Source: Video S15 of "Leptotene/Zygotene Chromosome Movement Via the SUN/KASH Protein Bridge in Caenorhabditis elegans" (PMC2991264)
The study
The authors film GFP-tagged SUN-1, an inner nuclear envelope protein, in germline nuclei of live adult hermaphrodites immobilised with levamisole. They compare wild type with meiotic mutants in early meiotic prophase (the transition zone, leptotene/zygotene). SUN-1::GFP aggregates mark where chromosome ends attach to the nuclear envelope; the authors call small ones foci and large ones patches.

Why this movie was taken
It is the cra-1(tm2144) case in a set of meiotic regulator mutants. CRA-1 was already known to be needed for normal assembly of the central region of the synaptonemal complex. Greyscale signal is SUN-1::GFP; chromatin is not shown. Three panels side by side are enlarged views of three independent nuclei; parts of neighbouring nuclei may be visible. Frames are maximum projections of optical sections 1 µm apart. The methods give one stack every 5 s for 15 min, but this file has 90 frames and no clock, so its frame interval is uncertain. Scale bar 2 µm.

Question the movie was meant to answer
How do SUN-1::GFP aggregates behave over time in nuclei lacking normal CRA-1 function, in number, position and any movement or contact?

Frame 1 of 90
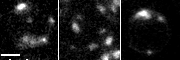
These germline nuclei in early meiotic prophase must bring each chromosome together with its homologue, and SUN-1 helps by coupling chromosomes to forces outside the nucleus. From other work, SUN-1 spans the inner nuclear membrane and binds the KASH protein ZYG-12 in the outer membrane, which links to dynein and microtubules. One end of each chromosome, carrying the pairing center, attaches where SUN-1 gathers. In wild type these attachments travel along the envelope, meet as patches and separate again while homologues are sorted, and the synaptonemal complex then holds matched partners together. Without normal CRA-1 the central region of that complex assembles poorly, so the movie asks whether chromosome ends keep moving, joining and parting when synapsis is compromised.

At the start, SUN-1 is already concentrated into aggregates in all three nuclei, so recruitment to attachment sites does not require normal CRA-1. In the third nucleus a faint envelope rim carries one large patch, a small focus beside it and another at the opposite side. The first has a compact bright aggregate and, across from it, a broad diffuse one ending in a bright point; the second has several scattered aggregates. The large patches probably hold several chromosome ends, but chromatin is unlabelled and a single frame cannot show motion.

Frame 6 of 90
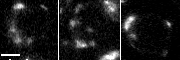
Chromosome-end attachments are moving along the envelope in all three nuclei, so the motion does not require normal CRA-1. In the third nucleus the large SUN-1 patch spreads along the rim and slides about a quarter of the way down one side, its biggest step coming last. The small focus beside it moves the opposite way before settling, so whole-nucleus rotation cannot explain the motion; dynein pulling through ZYG-12 is the probable driver. The patch now nears another focus that became visible early in the interval.

In the second nucleus a bright aggregate travels to its smaller neighbours and they become one patch, from which a small focus then appears to part. Another aggregate stretches and sheds a focus. The first nucleus's broad aggregate separates from its bright point, then spreads along the envelope. Attachments thus seem to join and part, though projection can make ends at different depths look joined.

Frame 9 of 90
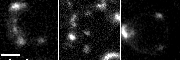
Chromosome-end attachments keep meeting and parting without normal CRA-1, which suggests that movement and contact can continue when synapsis is compromised. In the first nucleus, a small SUN-1 focus travels about 2 µm over three frames until it abuts the bright aggregate, while at the opposite end of the curved cluster another focus pulls away, mostly in the last step. Joining and leaving thus occur at once in one nucleus.

In the second nucleus, the large patch appears to jump toward the side aggregate, leaving its small neighbour behind. The two touch briefly, then separate; the jump is big enough that identities are uncertain. In the third, the patch compacts, then slides down to the dim focus, which barely moves. They now touch but remain distinct, so contact has not mixed them. The focus across the nucleus shifts too, in the same rotational sense, but the nearly stationary dim focus argues against simple rotation. Dynein probably pulls attachments separately, with projection possibly exaggerating contacts.

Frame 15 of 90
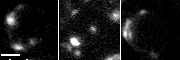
Chromosome-end attachments are being pulled apart within patches and gathered again, so without normal CRA-1 the contacts remain reversible. In the second nucleus, the compact SUN-1 patch draws out along the envelope, apparently taking in its upper neighbour. At full stretch it touches a small focus, then breaks into two unequal pieces and within one frame is compact again, with that focus separate. Opposing dynein pulls on several clustered ends could explain this stretch and recoil. Two central foci also draw together, leaving one visible.

In the third nucleus, the upper focus barely moves for several frames, then jumps about 1.7 µm in one frame toward the patch just as the patch spreads into a crescent. The lower focus approaches from the other side, and these opposite directions exclude simple rotation. In the first, a side focus parts from the bright aggregate, which then slides about 1.6 µm along the envelope, while two lower aggregates approach without fusing. Chromatin is unlabelled, so whether homologues are meeting remains unknown.

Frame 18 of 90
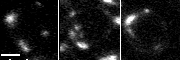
Chromosome ends that had gathered into patches are again being drawn apart, so contacts made without normal CRA-1 still do not lock the attachments together. In the third nucleus, the SUN-1 crescent first bunches up, then opens into a bright and a dim limb. In the last step the bright limb swings about 1 µm toward the upper focus while the dim one trails behind, as if different ends in one patch feel different pulls. The lower focus has already jumped away in the opposite direction along the envelope.

In the first nucleus, the two lower aggregates that had approached now part: the side focus travels about 1.7 µm, nearly all within two frames, while its partner follows more slowly and spreads. The upper aggregate loses its tail as a separate focus appears farther along, possibly the tail's released end.

In the second nucleus, the central focus moves toward the patch, briefly seeming bridged to it by a faint SUN-1 strand. The patch then shifts close to the lower focus's position, probably joining it and leaving dimmer foci behind, though identities are uncertain.

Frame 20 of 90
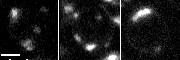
Chromosome-end attachments gather into one patch in the third nucleus while a cluster disperses in the second, so without normal CRA-1 the exchange of partners still runs both ways. In the third nucleus, the bright limb advances about 1 µm to the upper focus, which scarcely moves, and SUN-1 briefly forms a continuous band roughly 3 µm long. The trailing dim limb then catches up and the band shortens into a brighter patch, with no separate upper focus. Leading ends pulled by dynein and lagging ends drawn after them would explain this stretch and recoil; the nearly stationary lower focus again excludes simple rotation.

In the second nucleus, the patch slides about 1 µm along the envelope with one dim focus following. The other clustered foci vanish from their positions in a single frame as foci appear elsewhere, so they probably scattered, though identities cannot be traced. In the first, the side focus pauses, then jumps back about 0.9 µm toward the lower aggregate it had left, without touching it.

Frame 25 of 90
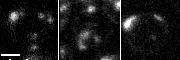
Opposing pulls are now splitting the third nucleus's patch, so without normal CRA-1 even the large gathering just formed stays reversible. SUN-1 first draws out into an arc with a dim leading end and a thin tail. The tail then separates and continues the other way, while the main body jumps about 1.3 µm along the envelope in the last step, onto its leading end, and compacts. The departing piece may be the recently absorbed upper focus, but its identity is lost inside the patch. Opposite motion within one patch suggests that different ends are pulled separately, probably by dynein.

In the first nucleus, the side focus leaves the lower aggregate again and travels about 1.5 µm to lie beside another focus without fusing; the lower aggregate resolves into two dim foci while the bright one hardly moves.

In the second, the patch and its follower gather, then spread into a dim, curved cluster nearer the nuclear centre, probably on the envelope's upper or lower face. An upper focus slides away separately and brightens, perhaps by joining a neighbour.

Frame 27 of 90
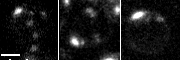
The third nucleus's patch reverses and heads back toward the focus that split from it, so without normal CRA-1 separated attachments can be drawn together again. SUN-1 first extends a dim leading end along the envelope, then the bulk jumps about 1.2 µm onto that position and compacts. The waiting focus barely moves, and faint signal now lies between them, without clear fusion. A leading end pulled first, probably by dynein, could draw the others after it.

In the second nucleus, the dim curved cluster gathers within one frame into a bright compact aggregate, from which a small focus then resolves. Some brightening may come from stacked ends in projection. The opposite focus stays put, while the upper one broadens and may be dividing.

In the first nucleus, the paired foci part: one travels about 1.4 µm inward as a small focus beside the bright aggregate moves outward. The two lower foci hardly move, again favouring separate pulls over rotation.

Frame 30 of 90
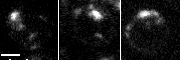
Chromosome-end attachments in the second nucleus appear to relocate from one cluster to another, so without normal CRA-1 long-range movement probably persists. The compact SUN-1 patch first stretches as a focus appears between it and the upper group. It then becomes diffuse, with a thin strand reaching toward that group, and in the last step a bright aggregate sits more than 2 µm away at the strand's far end. The patch probably followed leading ends across the envelope's upper or lower face. Signal from neighbouring nuclei fades over the same frames, however, so a brief shift of the sample or focus may exaggerate the dimming and part of the jump. The opposite focus stays nearly still, arguing against rotation.

In the third nucleus, the patch lengthens and reaches the waiting focus, making a continuous arc and completing the contact that was unclear before. Two dim foci simultaneously appear beyond its other end, possibly ends pulled off the opposite way.

In the first, the inward focus moves about 1 µm to the bright aggregate, separates, then touches it again, while the lower foci stay near their places: a repeated, reversible contact.

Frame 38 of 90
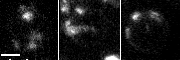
Attachments joined in the preceding frames are separating again, so contacts made without normal CRA-1 remain temporary. In the third nucleus, the SUN-1 arc compacts and splits in two. One piece bends inward, probably across the upper or lower face of the envelope, then within a couple of frames flattens back onto the rim and compacts about 2 µm from its former partner, which stays near its place. The two dim side foci gather into one.

In the first nucleus, the two lower foci merge and brighten as the upper aggregate loses its attached focus, which may have joined them. This new patch then spreads and breaks into dimmer foci, one well apart, while the upper aggregate slides separately.

In the second, the bright aggregate spreads in one frame while signal from neighbouring nuclei is almost gone, so a passing focus or sample shift may account for part of that change. As the neighbours return, a broad central patch forms, lingers for several frames, then moves abruptly to one side, trailing a thin tail, as if dynein pulled its leading ends first.

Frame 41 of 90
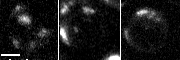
In the third nucleus, the two halves of the patch that had split rejoin, so attachments separated without normal CRA-1 can still find each other again. The brighter SUN-1 piece does the travelling, sliding about 0.8 µm along the envelope with its largest step last, while its partner stays nearly in place and spreads. They end as one arc of uneven brightness. The side focus hardly moves, so rotation cannot account for the closure.

In the second nucleus, the broad patch condenses within one frame into a bright aggregate at the edge of view, and its tail disappears. A dim focus remains where the tail lay and then creeps toward the patch, perhaps a lagging end being drawn in. The upper focus jumps about 0.9 µm the other way and stretches. Surrounding signal stays put, so drift is an unlikely cause.

In the first, the lower cluster pulls apart as one focus jumps outward in the last step, leaving its partner behind.

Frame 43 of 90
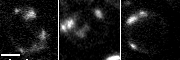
Attachments in the second nucleus are redistributed among clusters, so exchange without normal CRA-1 still involves release as well as joining. The edge patch first draws out into a thin line with a side bulge. It then gives way in one frame to two bright lobes and a dim, broad cluster about 1.5 µm away. The upper focus at the edge vanishes from its place and probably joined the lobes, while the tail and bulge probably formed the dim cluster. The small dim focus moved away from the patch before this, so my suggestion that it was being drawn in looks wrong.

In the third nucleus, the bright end of the arc leads along the rim and the trailing SUN-1 gathers behind it into a second lobe. The side focus moves about as far in the same sense, so rotation may contribute here.

In the first, the lower foci approach along an arc. The upper aggregate jumps about 0.9 µm in the opposite rotational sense to the lower-side focus, favouring separate pulls.

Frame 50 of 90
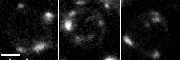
Contacts remain reversible without normal CRA-1: the third nucleus's rejoined patch is pulled apart again. Its leading SUN-1 lobe detaches and slides about 2 µm along the envelope toward the side focus, with a large step early on, then stops. The two come close, with faint signal between them, but do not fuse, and the focus moves on about 2.5 µm from its starting place. Meanwhile the trailing lobe travels the opposite way and becomes diffuse. The rotation I allowed for in the last note cannot explain this; separate dynein pulls probably can.

In the first nucleus, the upper aggregate compacts, then moves more than 2 µm in a few frames, leaving its small neighbour behind. The lower foci form a continuous band, which separates into a patch and a focus.

In the second, the dim cluster moves up beside the edge patch and spreads against it, then a distinct focus resolves there. Other foci become visible around a faint envelope rim, so attachments are probably dispersing, though their origins are uncertain.

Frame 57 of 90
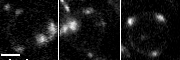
Attachments in the first nucleus that had been far apart are brought together, so long-range approach persists without normal CRA-1. The lower SUN-1 patch first compacts and moves about 1.3 µm toward the upper one over four frames, then slips back slightly. After several quiet frames, the upper patch slides about 1.6 µm down the envelope in the last two steps, until fainter signal links them. The lower-side focus stays put, so separate pulls explain this better than rotation.

In the third nucleus, the bright patch stretches, then travels about 2 µm along the rim in successive steps, away from the almost stationary lower focus. A dim focus, probably on the upper or lower face, moves the opposite way. The trailing lobe that had become diffuse condenses again, so its ends had probably spread without losing their attachment.

In the second nucleus, the upper focus and dim cluster probably join the edge patch. The patch then spreads and compacts, and ends as two lobes; foci reappear nearby, but their origins are uncertain.

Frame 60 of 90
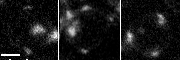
The close approach in the first nucleus lasts only briefly, so without normal CRA-1 even attachments brought together from a distance are not held. The former upper SUN-1 patch keeps sliding down the envelope, while its lower partner moves about 1 µm the opposite way, mostly in one step. They pass side by side and the faint link disappears. Separate pulls in opposite directions, probably by dynein, explain this better than rotation or drift.

In the third nucleus, the brightest patch lengthens along the rim for two frames, then jumps about 1.5 µm toward the lower focus in the last step and compacts. The upper and lower attachments scarcely move, so the force acts locally.

In the second nucleus, the two lobes blur into one broad cluster, which slides about 0.7 µm along the envelope and condenses, leaving a diffuse tail. A thin neighbouring aggregate follows and compacts beside it without clearly fusing, and may belong to an adjacent nucleus.

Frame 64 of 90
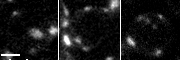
A chromosome-end cluster in the third nucleus is scattered, while ends in the second draw together tightly, so gathering and release still run in parallel without normal CRA-1. In the third, the compact upper SUN-1 patch loosens in a single frame, stays diffuse for three frames, then resolves into dim foci spread over about 2 µm. Its ends were probably pulled apart across the envelope; the left and lower attachments only jitter, so bleaching or focus loss alone is unlikely.

In the second nucleus, the patch spreads as two foci resolve below it, stretches along the edge, then abruptly condenses about 1 µm from its starting place, leaving a separate focus behind. Stacked ends in projection may add to its brightness. The opposite focus moves about 1.1 µm up the rim.

In the first, the two patches reverse: the one that had slid down the envelope moves back up about 0.5 µm and its partner drifts back down about as far, so they pass again without fusing. Opposite reversals within one nucleus suggest that the pulls on each cluster change direction. The upper focus meanwhile travels about 1.7 µm along the envelope, so attachments still move at different speeds.

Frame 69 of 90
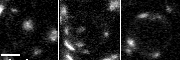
Chromosome ends in the second nucleus are pulled out along the envelope and separated, showing again that without normal CRA-1 even a tightly gathered cluster can come apart. Its compact SUN-1 patch shifts back up the edge, lingers, then stretches in one frame into a line about 2 µm long. The line then draws in from both ends, leaving a dim focus near its upper end. Strong pull on leading ends, probably by dynein, could strip off a lagging attachment. Meanwhile, the opposite focus moves about 2.5 µm down the rim in two jumps; both sides descend while neighbouring signal stays put, excluding rotation or drift. The upper focus leaves the rim, probably crossing the envelope's upper or lower face.

In the third nucleus, the scattered ends regather on the rim and partly condense, showing that dispersal too is reversible. A focus appears against the outer side of the side patch, where a neighbouring nucleus's signal had been visible, so it need not have come from the patch. The lower focus stays put.

In the first, the two patches separate without fusing, one accelerating away over about 1.2 µm.

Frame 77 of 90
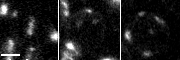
Chromosome-end clusters in the second nucleus undergo repeated stretch and recoil without normal CRA-1, as though opposing pulls keep testing their cohesion. Its SUN-1 patch shortens, draws into a line about 2 µm long, compacts, extends a thin tail and compacts again, staying in much the same place. Two inner foci also diverge, one toward the rim and the other toward the patch, which it may join. The opposite focus fades from view, its fate uncertain.

In the third nucleus, the regathered ends split again: one focus hardly moves while the other travels along the rim until they lie nearly 2 µm apart. The side patch jumps about 1 µm upward in the last step as the lower focus creeps along in the same rotational sense, so slight rotation may contribute. The focus that lay against the side patch moves off outside the rim, which supports its belonging to a neighbouring nucleus.

In the first, the side patch jumps over 1 µm and returns, while the central patch stretches into a line without splitting.

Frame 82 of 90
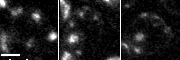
Without normal CRA-1, attachments can still leave one stretch of the envelope for another. In the third nucleus, the side SUN-1 patch departs from the rim and travels nearly 2 µm inward, mostly within two frames, then drifts partly back. It appears rounder and dimmer there, as expected if it is now seen face-on across the envelope's upper or lower surface. The lower focus moves about 1 µm along the rim as the patch passes it, the upper one stays put, and the rim aggregate beyond splits into pieces nearly 2 µm apart. The rotation I allowed for last time cannot explain this; separate dynein pulls probably can.

In the first nucleus, the central patch breaks into small foci, then within two frames regathers, brighter and about 1 µm away. An intermediate focus probably joins the upper neighbour, which broadens.

In the second, the upper focus stretches and apparently breaks up, while the patch spreads, shifts about 0.8 µm and recompacts.

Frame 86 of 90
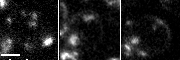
Without normal CRA-1, clustered attachments keep dispersing and gathering as the movie nears its end. In the first nucleus, the central SUN-1 patch stays bright for two frames, then abruptly dims as a focus appears inward of it; two faint foci remain, probably because its ends were pulled apart. The upper neighbour also splits, one focus moving outward about 0.8 µm. The side patch stretches and slides about 0.7 µm down the envelope, then recompacts, so cohesion differs between clusters in one nucleus.

In the second nucleus, the patch spreads inward, thins to a dim streak, then regathers within two frames close to its starting place, another recoil. The two upper foci close up and, in the last step, become one elongated patch.

In the third, the face-on patch condenses and moves about 0.5 µm toward an aggregate at the lower side without fusing, while the lower focus creeps away. That aggregate seems to lie at or just outside the envelope rim, so it may belong to a neighbouring nucleus. The upper focus holds its place until the last frame, when it is no longer visible. One frame cannot show whether it moved or only dimmed, and the focus seen about 2 µm away lies outside the rim, so probably belongs to a neighbour.

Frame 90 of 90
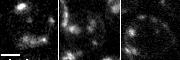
Chromosome-end attachments are still changing partners when the recording ends, so without normal CRA-1 they show no sign of settling into fixed clusters. In the third nucleus, the face-on SUN-1 patch leaves the lower-side aggregate, moves about 0.9 µm back to the rim and condenses. The lower focus reverses its retreat and comes against that aggregate, mostly within two frames; because the aggregate may belong to a neighbouring nucleus, this contact could be overlap rather than joining. The upper focus is visible again within a frame, so its absence was brief, and SUN-1 along the upper rim resolves into several foci. These different directions favour separate pulls, probably by dynein.

In the second nucleus, the patch moves about 1 µm up against rim signal that probably belongs to a neighbour, while the upper patch splits, regathers and moves inward.

In the first, two upper foci merge and a small focus travels about 1.5 µm to another. Its final frame abruptly repeats the movie's opening arrangement, almost certainly a playback loop rather than a rearrangement. Across the movie, attachments move and join reversibly; whether partners are homologous remains unknown.

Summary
In early meiotic prophase, SUN-1 gathers in the inner nuclear membrane where chromosome ends attach. From other work, ZYG-12 links these sites to dynein and microtubules, so the ends can be moved while homologues are sorted (PMC6823321). CRA-1 acts later in that pathway, helping to build the synaptonemal complex's central region; without it, chromosome ends pair early but the pairing is not stabilised (PMC2408554).

All three cra-1 nuclei already carry SUN-1 foci and patches at frame 1, and these keep moving along the envelope. In the third nucleus, the patch and upper focus join by frame 20, split by frame 25, rejoin by frame 30, separate by frame 38, close up at frame 41 and part again by frame 50. Its upper patch scatters by frame 64 and partly regathers by frame 69. In the second, clusters repeatedly stretch, break and recompact, notably in frames 9–15 and 64–77. In the first, two distant patches approach by frame 57, pass at frame 60, reverse by frame 64 and separate by frame 69. The first nucleus's last frame is almost certainly a playback loop.

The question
The movie answers this partly. Without normal CRA-1, SUN-1 aggregates remain mobile and their contacts reversible. Visible number changes in both directions: the third nucleus shows one large patch and one distant focus at frame 20, but several dim foci at frames 64 and 90. Steps of about 1–2 µm, joining and splitting appear in frames 18–30 and 38–50. Opposite or unequal motions within one nucleus, as in frames 50–64, argue against simple rotation. No lasting arrest or stable clustering appears.

The study's SUN-1::GFP control movie also shows aggregates that travel, stretch and split. In wild type, ends generally stay together for only 1–3 min (PMC6823321), so reversibility alone is not a cra-1 defect. In the study's SUN-1(G311V) movie the foci hardly move: successive frames correlate at 0.95–0.98, against 0.73–0.80 here and 0.77–0.84 in the control. That allele breaks binding to ZYG-12 (PMC3649994, PMC6823321), so the cra-1 motion very probably uses the same bridge. Projection makes counts and some fusions uncertain, neighbouring nuclei intrude, a focus or sample shift may affect the second nucleus around frames 29–33, and the uncertain frame interval prevents firm speeds. Unlabelled chromatin leaves pairing and synapsis unknown.

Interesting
1. Patches often extend a thin leading end before the bulk follows or recoils (third nucleus, frames 18–27; second, 69–77). Unequal pulls on elastically linked ends could cause this. I am fairly confident of the pattern, less of the cause. Faster volumetric imaging with labelled pairing centers and partial dynein depletion would test it.

2. Some attachments stay almost still for several frames, then move suddenly (third nucleus, upper focus, a 1.7 µm jump after frame 13; first nucleus, upper patch, 1.6 µm in two steps after frame 55). Motors may engage intermittently, or opposing pulls may balance. Confidence is moderate, because identities can be lost. Imaging dynein or microtubules alongside SUN-1 would help.

3. The third nucleus's large bright patch at frames 1 and 20 has given way to smaller, dimmer aggregates by frames 64 and 90. Cohesion may weaken with time. The panel's total signal does not fall steadily, which fits redistribution better than bleaching alone, but saturation, display scaling and neighbouring signal limit this, and one nucleus is little evidence. Longer low-light recordings of many cra-1 and wild-type nuclei, with summed intensity measured, would separate these.

